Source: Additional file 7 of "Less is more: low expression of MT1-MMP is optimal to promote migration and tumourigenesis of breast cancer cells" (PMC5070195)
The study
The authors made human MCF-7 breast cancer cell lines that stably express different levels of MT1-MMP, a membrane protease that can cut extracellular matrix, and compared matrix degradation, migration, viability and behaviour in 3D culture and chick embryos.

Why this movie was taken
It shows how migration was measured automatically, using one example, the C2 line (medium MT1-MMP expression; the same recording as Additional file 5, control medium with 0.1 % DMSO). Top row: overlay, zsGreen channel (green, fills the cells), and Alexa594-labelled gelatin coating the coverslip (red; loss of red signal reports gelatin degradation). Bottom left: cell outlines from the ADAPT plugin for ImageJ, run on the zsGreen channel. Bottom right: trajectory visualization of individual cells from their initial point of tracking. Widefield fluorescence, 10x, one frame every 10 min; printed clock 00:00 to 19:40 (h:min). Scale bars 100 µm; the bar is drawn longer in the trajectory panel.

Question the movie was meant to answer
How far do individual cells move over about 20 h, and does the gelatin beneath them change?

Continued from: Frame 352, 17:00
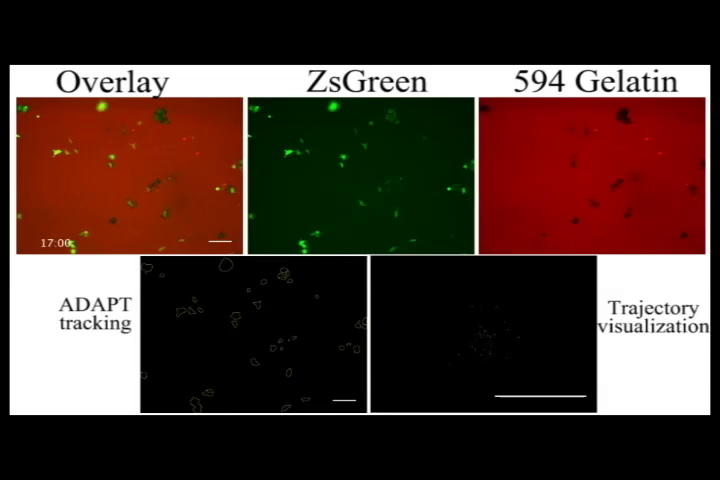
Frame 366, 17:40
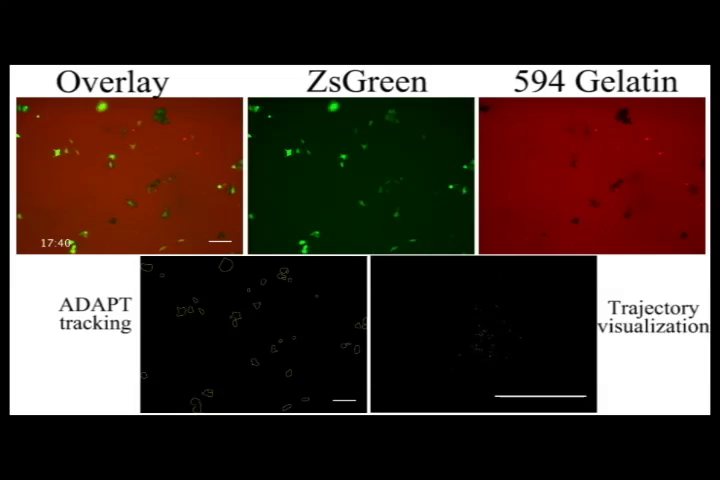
The bright upper-left cell keeps changing which sides it holds on to, without stepping. It pulls in its pointed extensions by 17:10, stretches toward its neighbour by 17:20, then contracts into a broad, four-cornered body by 17:40, with its centre moving about 10 µm or less. Actin protrusions probably anchor at several corners while actomyosin pulls between them, so the forces nearly balance. The lower cluster rounds into smoother lobes, and the bright cell near the right edge shifts roughly 15 µm toward its neighbour, probably re-forming contact.

The probable daughters below the right-of-centre gap lengthen and flatten over gelatin that was already cleared, so the depleted patch still supports respreading. They remain hard to separate, and ADAPT drops or merges their outlines, so small displacements there are uncertain.

Most gelatin gaps change by only a few per cent over 40 minutes as overall brightness rises and falls. The upper-central loss persists and widens slightly beneath the elongated weak cell, so it is real, shallow proteolysis rather than flicker. Most trajectories stay within about 40 µm, without a common heading.

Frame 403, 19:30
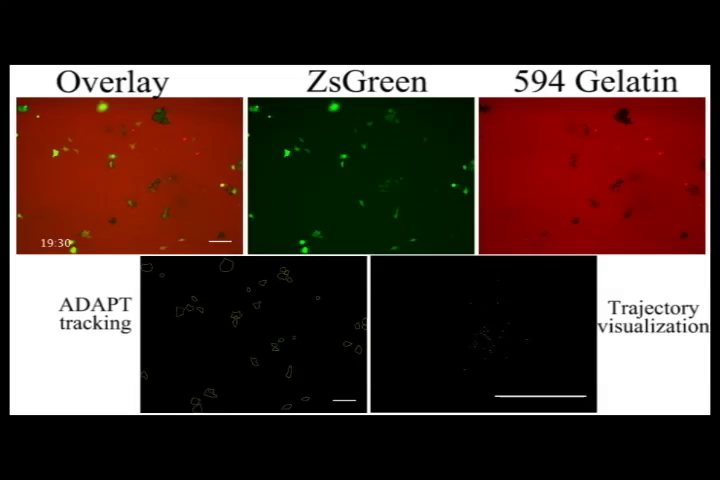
A cell divides within the largest gap. One member of the top-edge group rounds up at 18:30, stays a bright ball until 18:50, and is two round daughters at 19:00 that flatten side by side by 19:30. The dark gelatin around it stays dark as the cell rounds, so the matrix itself is missing there. The probable daughters below the right-of-centre gap also separate into two spread cells by about 19:00.

The remaining cells spread and contract with little net travel. The bright upper-left cell loses its four corners and narrows into a wedge almost in place. The lower cluster draws into two compact bodies, while the group above it spreads out and its zsGreen dims, probably because the cells thin.

The paired gap beneath the central cells grows by at least a third, especially around its upper part, so MT1-MMP activity probably continues there; the upper-central loss also widens, while the two gaps without zsGreen have stopped growing.

Most trajectories end within about 40–50 µm, with no common heading. One outlier exceeds 60 µm, and the bright, rounded cell near the right edge has indeed shifted that far from its start, so movement of this size is real but rare. Over nearly 20 h, C2 cells therefore move slowly, and persistent matrix loss stays local, mainly beneath cells that linger.

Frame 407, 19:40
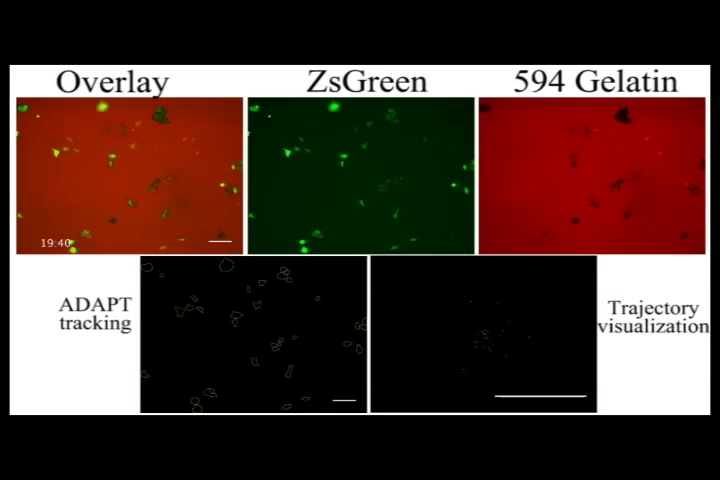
The bright upper-left cell is still probing rather than travelling. Over the last ten minutes it draws its blocky wedge into a triangle with a pointed extension away from its neighbours, while its body stays nearly in place. Actin is probably pushing out a new protrusion there while older adhesions hold the rest of the cell, but the recording ends before we can see whether this becomes a step.

The established gelatin gaps keep their positions and outlines, so no new proteolysis is resolved. Their persistence fits lasting matrix loss, probably from MT1-MMP acting beneath cells that linger, although the spots without visible zsGreen cannot be assigned to a cell.

Trajectories still scatter without a common heading, with most ending within about 40–50 µm. The dot beyond 60 µm is now barely visible, but the bright, rounded cell near the right edge is still there, nearly 70 µm from where it began. It took the whole recording to get that far, so even the longest shift followed here is slow.

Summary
MCF-7 C2 cells move by protruding, adhering and contracting, while surface MT1-MMP can cut the gelatin beneath them. At 00:00 the gelatin lacks clear cell-shaped gaps. The first are visible by 00:40 and several are distinct by 02:30, mostly under cells that linger. By about 05:30 clearing follows a stretching cell right of centre, and by 09:50 a branched gap lies under a nearly stationary lower-centre cell. MT1-MMP delivered repeatedly to fixed adhesions or invadopodia would probably produce this. Loss continues to the end: the top-edge gap grows from roughly 30 µm wide at 02:30 to about 50 µm at 09:50 and 70 µm at 19:40, and gaps beneath the central and right-edge cells also enlarge late.

Motility stays low. The bright upper-left cell steps roughly 25 µm by 04:40, shifts about 35–40 µm toward its neighbours between 07:30 and 11:20, and ends only about 25 µm from its start. Between steps it spreads and contracts, probably because its adhesions pull against each other. Other cells divide: the clearest divisions give daughters at 14:50 beside the upper-left cell and at 19:00 in the top-edge group, with probable ones at 04:20, 06:30 and 16:40.

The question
The movie answers this partly. Cells move little: trajectories lie mostly within 20 µm at 02:30, 30 µm at 09:50 and 40–50 µm at 19:40, without a common heading. The longest shift followed directly, by the bright rounded cell near the right edge, is nearly 70 µm, or about 3.5 µm/h net; total path length is longer. Divisions and split, merged or lost outlines make individual values uncertain.

The gelatin does change. Fixed local gaps appear, extend, branch and grow, and persist through field-wide brightness changes, supporting real loss. In the companion recording of parental cells no such gaps grow, which fits a role for the introduced MT1-MMP. Yet the companion C3 recording shows none either, so expression of the gene alone may not be enough, and without an inhibitor here this movie cannot assign the loss to MT1-MMP.

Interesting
1. zsGreen brightness does not predict clearing. The bright upper-left cell and the large bright top-edge body leave no visible gap, and the largest gap lies under weak cells, but the bright central and right-edge cells also make gaps (02:30–19:40). Reporter and protease levels may be uncoupled, or cells may differ in adhesion. Bleed-through is unlikely to hide loss, since gelatin signal is not raised beneath bright parental cells. Confidence is moderate; surface MT1-MMP staining of tracked cells would test it.

2. Gaps outlast the spread shape of the cells above them. When cells right of centre (16:00–16:30) and at the top edge (18:30–18:50) round up to divide, the gelatin stays dark, and the daughters respread there. This strongly supports matrix loss over shading. Whether daughters inherit the activity is open; imaging tagged MT1-MMP and cortactin through division, with and without inhibitor, would show it.

3. Two gaps, one below centre and one at lower right, have no visible zsGreen. They are absent at 00:00, grow for about 8–10 h, then stop near 900 µm². A cell without zsGreen fits this better than a coating defect, and the plateau may mean that it stopped degrading, left or died. The growth is clear; its maker is open. Phase contrast and nuclear staining would identify it.

